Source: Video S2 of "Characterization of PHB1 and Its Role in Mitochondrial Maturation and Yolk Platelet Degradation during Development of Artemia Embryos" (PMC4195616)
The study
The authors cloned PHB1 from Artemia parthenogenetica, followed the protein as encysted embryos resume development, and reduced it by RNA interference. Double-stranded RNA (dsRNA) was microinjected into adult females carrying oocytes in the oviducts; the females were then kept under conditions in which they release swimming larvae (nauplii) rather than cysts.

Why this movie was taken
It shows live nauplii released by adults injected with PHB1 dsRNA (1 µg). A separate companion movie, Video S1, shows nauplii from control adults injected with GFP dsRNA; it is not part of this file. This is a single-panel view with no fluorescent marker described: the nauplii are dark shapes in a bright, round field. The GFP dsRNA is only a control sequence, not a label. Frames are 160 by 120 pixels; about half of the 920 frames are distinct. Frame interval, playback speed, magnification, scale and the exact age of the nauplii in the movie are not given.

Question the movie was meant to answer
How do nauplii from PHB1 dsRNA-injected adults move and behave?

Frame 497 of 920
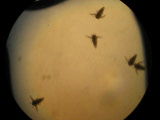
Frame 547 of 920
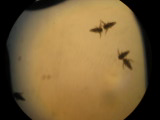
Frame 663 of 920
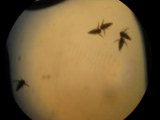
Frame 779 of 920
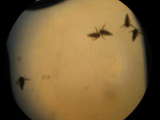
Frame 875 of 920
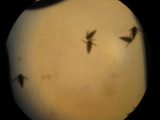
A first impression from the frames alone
Two separate pairs of larvae become durably joined late in the movie, after earlier close encounters ended in separation. Seen: the two loopers come close or touch several times early on (about frames 17-27, 158-173 and 315-368) and each time part. After about frame 513 they stay head to head to the end, and the active-passive pair stays linked from about frame 411. The notes record that control trunks touch only briefly. Inference: entry into contact is not enough, so something must differ in the later contacts. It could be head-first geometry, snagged setae, sticky or incompletely shed cuticle, or falling force to pull free. An adhesive or moulting defect would be a phenotype separate from weak swimming, and the background does not mention it.

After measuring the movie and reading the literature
Weak brine shrimp larvae stay paired after meeting
In one movie of sluggish prohibitin-depleted brine shrimp larvae, two pairs stayed coupled for about 400 and 500 movie frames after meeting head-first, perhaps because their swimming limbs caught on each other, while the longest of 12 close contacts found in one control movie was 16 frames; the cause is untested.

Nauplii row with large second antennae. The question is whether two pairs of larvae from PHB1 dsRNA-injected mothers become durably joined late in this movie, and whether that means an adhesive or moulting defect.

No test here can prove a link: setae are unresolved, and no slowed control larvae exist. What is seen is persistence. Two loopers meet head-on near frame 510 and remain paired to the last frame: over 511-905 their centroids stay 9.0-13.2 px apart, headings near antiparallel, and the pair turns 564 deg. Their bodies part by up to 3.7 px and close again. A fifth larva swims head-first into a resting one at about 405-411 and stays within reach to the end, though at 767-845 the bodies are apart, with an antenna bridging them in many frames but not clearly in all. In the control, 0 of 12 close runs exceeded 16 frames. That is 2 pairs in 1 movie against 1 unmatched control movie: controls swim faster and leave the plane.

What holds them? For the active-passive pair, frames 411-765 are plain pushing. Its later slow advance equals its pushing speed, and beat-scale motion shows no co-movement, so a tether there is unproven. The head-on pair is harder to explain by pushing: a smooth-contact model with measured speed and turning parts in about 20 frames, and the mean rotation has the sense expected of pinned heads (plus inference). Yet rotation and offset do not covary over time (r = 0.10), and the model misjudges the contact near frame 160. I put interlocked antennae at about 50% and jamming without a link at about 37%.

Earlier close runs (4 of 4) parted, but three were oblique or nearly parallel, and the one roughly head-first meeting coincided with a field jump. So 2 of 3 head-first meetings lasted; geometry is a lead, not a rule, and a change with time is not excluded.

A PHB1-specific adhesive or moulting defect is unsupported. Slow planar swimming is the reported phenotype and could itself prolong contact. The paper reports sluggish, weaker nauplii and mitochondrial defects, without joining in the passages read; Fig. 6 was not opened. Searches found no match.

Verdict: a genuine but small, apparently unreported observation, most likely a mechanical by-product of weak swimming.

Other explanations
1. Pushing and jamming without a true link (weak stroke, rim, planar confinement, flow). About 37%. For: (b), (c) and (e) above; pair speed falls to 0.14-0.21 from 0.52 px/frame as expected when partners oppose each other. Against: smooth-contact model parts in about 20 frames; rotation sense. This rival nearly explains the active-passive pair alone.
2. PHB1-specific adhesive or moulting defect. About 8%. For: 0 of 12 control runs lasted; 2 pairs here. Against: no mucus or moult visible, 4 of 4 earlier close runs parted, bodies reopen by up to 3.7 and 8.5 px, and slow swimming is confounded with knockdown. Untested at this resolution.
3. Debris thread or capillary attraction at a surface film. About 4%. For: larvae stay flat in one plane. Against: no thread seen; loopers passed at about 11-15 px early on without lasting capture.
4. Projection or tracking artefact. About 1%. Against: antiparallel geometry for 400 frames; P moves only after contact; no jump between about frames 40 and 900.
A change with time (rising stickiness, falling force) is not needed but not excluded: approach angles differ.

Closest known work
Nearest opened: PMC4195616 (source). Same movie; reports sluggishness. Left as new: two larval pairs that stay together for hundreds of frames, with their measured geometry.
PMC3956927 (opened, passages): Artemia ArSLK RNAi nauplii stop free swimming earlier under stress; same maternal dsRNA design with GFP control; no joining in passages read.
PMC4264340 (opened, passages): video tracking of Artemia nauplii under metals; speed only in passages read.
PMC10300678 (opened, passages): theory of near-wall squirmers, stable clusters of pullers from hydrodynamics; prolonged contact without glue, but idealised spheres.
PMC7671147 (barnacle nauplius kinematics) and PMC5121419 (microswimmer clusters): search results only, not opened.
Searches found no matching report, but cover titles and abstracts of open papers only; such a minor behaviour could be described in text that was not searched.

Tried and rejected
- Contact detector with local background: flagged the field edge as contact in every frame of the PHB1 movie; replaced.
- Two same-handed circlers held by smooth contact alone: simulation refuted it.
- Towing of P throughout: rejected for 411-765, where F pushes.
- Beat-scale P-F co-movement as a tether test at 767-845: came out against a tether.
- F's slow advance as tether evidence: withdrawn, since the speed equals its pushing speed.
- Covariation of rotation rate with heading offset: none (r = 0.10).
- Beat period from pair distance: spread over 14-20 frames, unused.

